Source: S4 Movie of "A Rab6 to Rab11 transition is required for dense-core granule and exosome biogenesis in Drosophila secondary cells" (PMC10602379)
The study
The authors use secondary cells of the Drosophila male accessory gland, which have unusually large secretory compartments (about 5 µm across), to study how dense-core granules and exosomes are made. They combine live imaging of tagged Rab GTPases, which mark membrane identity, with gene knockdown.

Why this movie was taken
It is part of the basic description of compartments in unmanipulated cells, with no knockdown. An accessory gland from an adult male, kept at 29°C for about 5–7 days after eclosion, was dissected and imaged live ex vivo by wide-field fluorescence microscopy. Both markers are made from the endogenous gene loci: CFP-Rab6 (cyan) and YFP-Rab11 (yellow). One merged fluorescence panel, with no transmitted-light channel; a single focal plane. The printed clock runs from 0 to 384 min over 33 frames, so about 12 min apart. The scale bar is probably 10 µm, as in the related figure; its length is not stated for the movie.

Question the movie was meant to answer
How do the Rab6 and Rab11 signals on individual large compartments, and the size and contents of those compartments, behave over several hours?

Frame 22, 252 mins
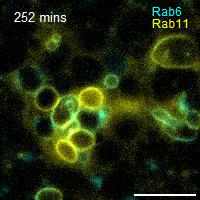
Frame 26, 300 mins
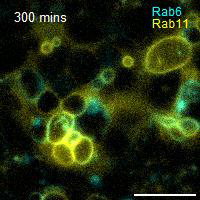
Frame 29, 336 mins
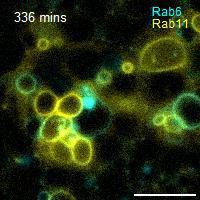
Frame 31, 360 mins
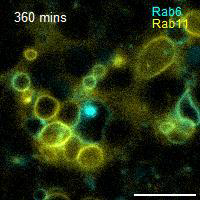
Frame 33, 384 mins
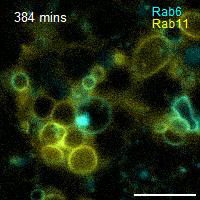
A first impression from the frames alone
An established Rab11 compartment repeatedly loses and regains Rab11 while its rim stays sharp. Seen: rim Rab11 is strong to 216 min, drops sharply by 228, returns by 264-276, is low again by 288, is high again by 348-360 and low at 372. The notes found rim Rab6 changing much less and the section not shrinking at the first two dips. The dips start 60-84 min apart. Established: Rab GTPases cycle between membrane and cytosol. Inference: recruitment to a mature granule membrane may pulse, for instance through GAP/GEF feedback or bursts of recycling carriers. Maturation would then not be a one-way switch. Focus drift remains possible, and probably explains the last dip, where Rab6 also falls.

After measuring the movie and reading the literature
A granule's Rab11 coat dims and recovers
In one living fly gland cell, the Rab11 ring on one large secretory compartment drops by about half within 12 minutes and then recovers, twice, but because the movie shows a single optical slice of a moving cell we cannot say whether the protein really left or the view of the compartment changed.

The tests that would decide the cause, a z-stack and an independent membrane marker, do not exist for this movie, so only the change in the picture is established: two dips with recovery, in one compartment of one cell.

Secondary cells pack cargo into compartments that lose Rab6 and gain Rab11 as they mature; the paper presents this as progressive. The first reader noticed one mature compartment whose Rab11 ring dims and returns.

It does. The rim above its lumen falls from 86±5 to 45±8 between 216 and 228 min, recovers to 72 by 276, falls to 41±5 at 288 and recovers to about 70 by 324-348. About half of the contrast goes; it looks like more because haze inside the ring goes too. Whole-field signal does not fall at these dips. The last dip coincides with falling Rab6 and falling field signal and should be set aside.

Is it focus? A simulated widefield sphere that halves its rim by defocus shrinks by about a fifth and keeps a bright centre. This ring grows 3-5%, its fitted rim is as thin or thinner, and its centre darkens. Simple defocus of a uniform sphere fails. Rim and lumen fall in ratios of 0.70-0.78, near the 0.61 expected if the whole shell dims, which favours real loss. A cruder width measure did rise during the dips, and the Rab6 estimate is too contaminated by compression to serve as a membrane control.

Other evidence points to a changed view. The movie is one plane. At the first dip the ring jumps about 1.2 µm, more than its surroundings, though jumps also occur without dimming. At the second it stays put, the best evidence for real loss; but a neighbouring Rab11 compartment dims in the same frame while a lower one brightens. Another neighbour stays steady.

In S3, 0 of 2 followed rings dips and recovers. S4 Fig shows this cell only at 0, 48 and 360 min; Fig 3 has no intensity plot; the passages read do not mention reversal. The nearest paper opened is the source itself. Work on the same cells reports rotating compartments. Waves of a membrane-identity lipid on worm phagosomes are a distant precedent (abstract only).

My judgement: observation confirmed, cause undecided; a changed view (48%) is slightly more likely than Rab11 cycling (38%). The claim covers this compartment only, and says nothing about whether maturation in general is reversible.

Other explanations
1. True loss and re-recruitment of Rab11 (about 38%). For: rim and lumen fall together; like for like (Gaussian rim amplitude) lumen falls 49 for a rim fall of 63, and 30 for 43, ratios 0.78 and 0.70, near the 0.61 of a uniformly dimming simulated sphere; rim stays thin; position continuous at dip 2. Against: position jump at dip 1, neighbour dimming at the same frame as dip 2, no membrane marker, Rab6 proxy not clearly independent, 0 of 2 rings in S3, and the best-followed neighbour (BR, frames 18-30) stays at 50-69 throughout, so it is not general.
2. Simple focus drift of one uniformly labelled compartment (about 6% for dips 1-2). Rejected by radius, width and lumen in the model; a z-polarised shell in the model also leaves lumen nearly unchanged. It remains likely for the last dip, where Rab6 and the whole field fall too.
3. Exposure, scaling or bleaching (about 2%). Against: field mean flat and BR steady at dips 1 and 2.
4. Exocytosis and replacement, or another identity change (about 6%). No event seen; 12-min sampling cannot exclude it.

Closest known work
PMC10602379 (source, opened): nearest. Same cell and markers; reports gradual gain of Rab11. Left as new: a repeated partial fall and recovery of the imaged Rab11 ring on one compartment, cause unknown.
PMC6492190 (opened, keyword passages): Rab6/Rab11 compartments of the same cells in optical slices; no time course found.
PMC12361456 (opened, keyword passages): time-lapses of the same cell type; compartments move and rotate; no Rab11 pulsing found.
PMC5065122 (opened, keyword passages): Rab11 lines dense-core granule compartments.
PMC3260314 (abstract only): PtdIns(3)P on worm phagosomes oscillates in two waves; a lipid on another organelle.
PMC7889263 (abstract only): Rabs in salivary granule maturation.

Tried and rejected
Exposure or bleaching. Simple defocus, against a simplified scalar widefield model (NA 1.35 assumed, no deconvolution). Registration of six regions and the whole field to find focus jumps: none stands out at dips 1-2, though small ones would be missed. Covariation: L with UR over frames 24-33 rho 0.50, p 0.14; L with BR rho 0.17, p 0.52: not significant. The regression slope of 1.18 between lumen and annulus-averaged rim cannot be compared with the simulated 0.61, which uses Gaussian amplitude; my first draft did so wrongly, and the like-for-like ratios are 0.70-0.78. Fits of UR at frames 22-23, of the original compartment, and of B and BR in some frames are wrong or partial, so their changes are judged partly by eye. Blue rim amplitude may be compression leakage (width about 0.85 px, against 1.4 in red).

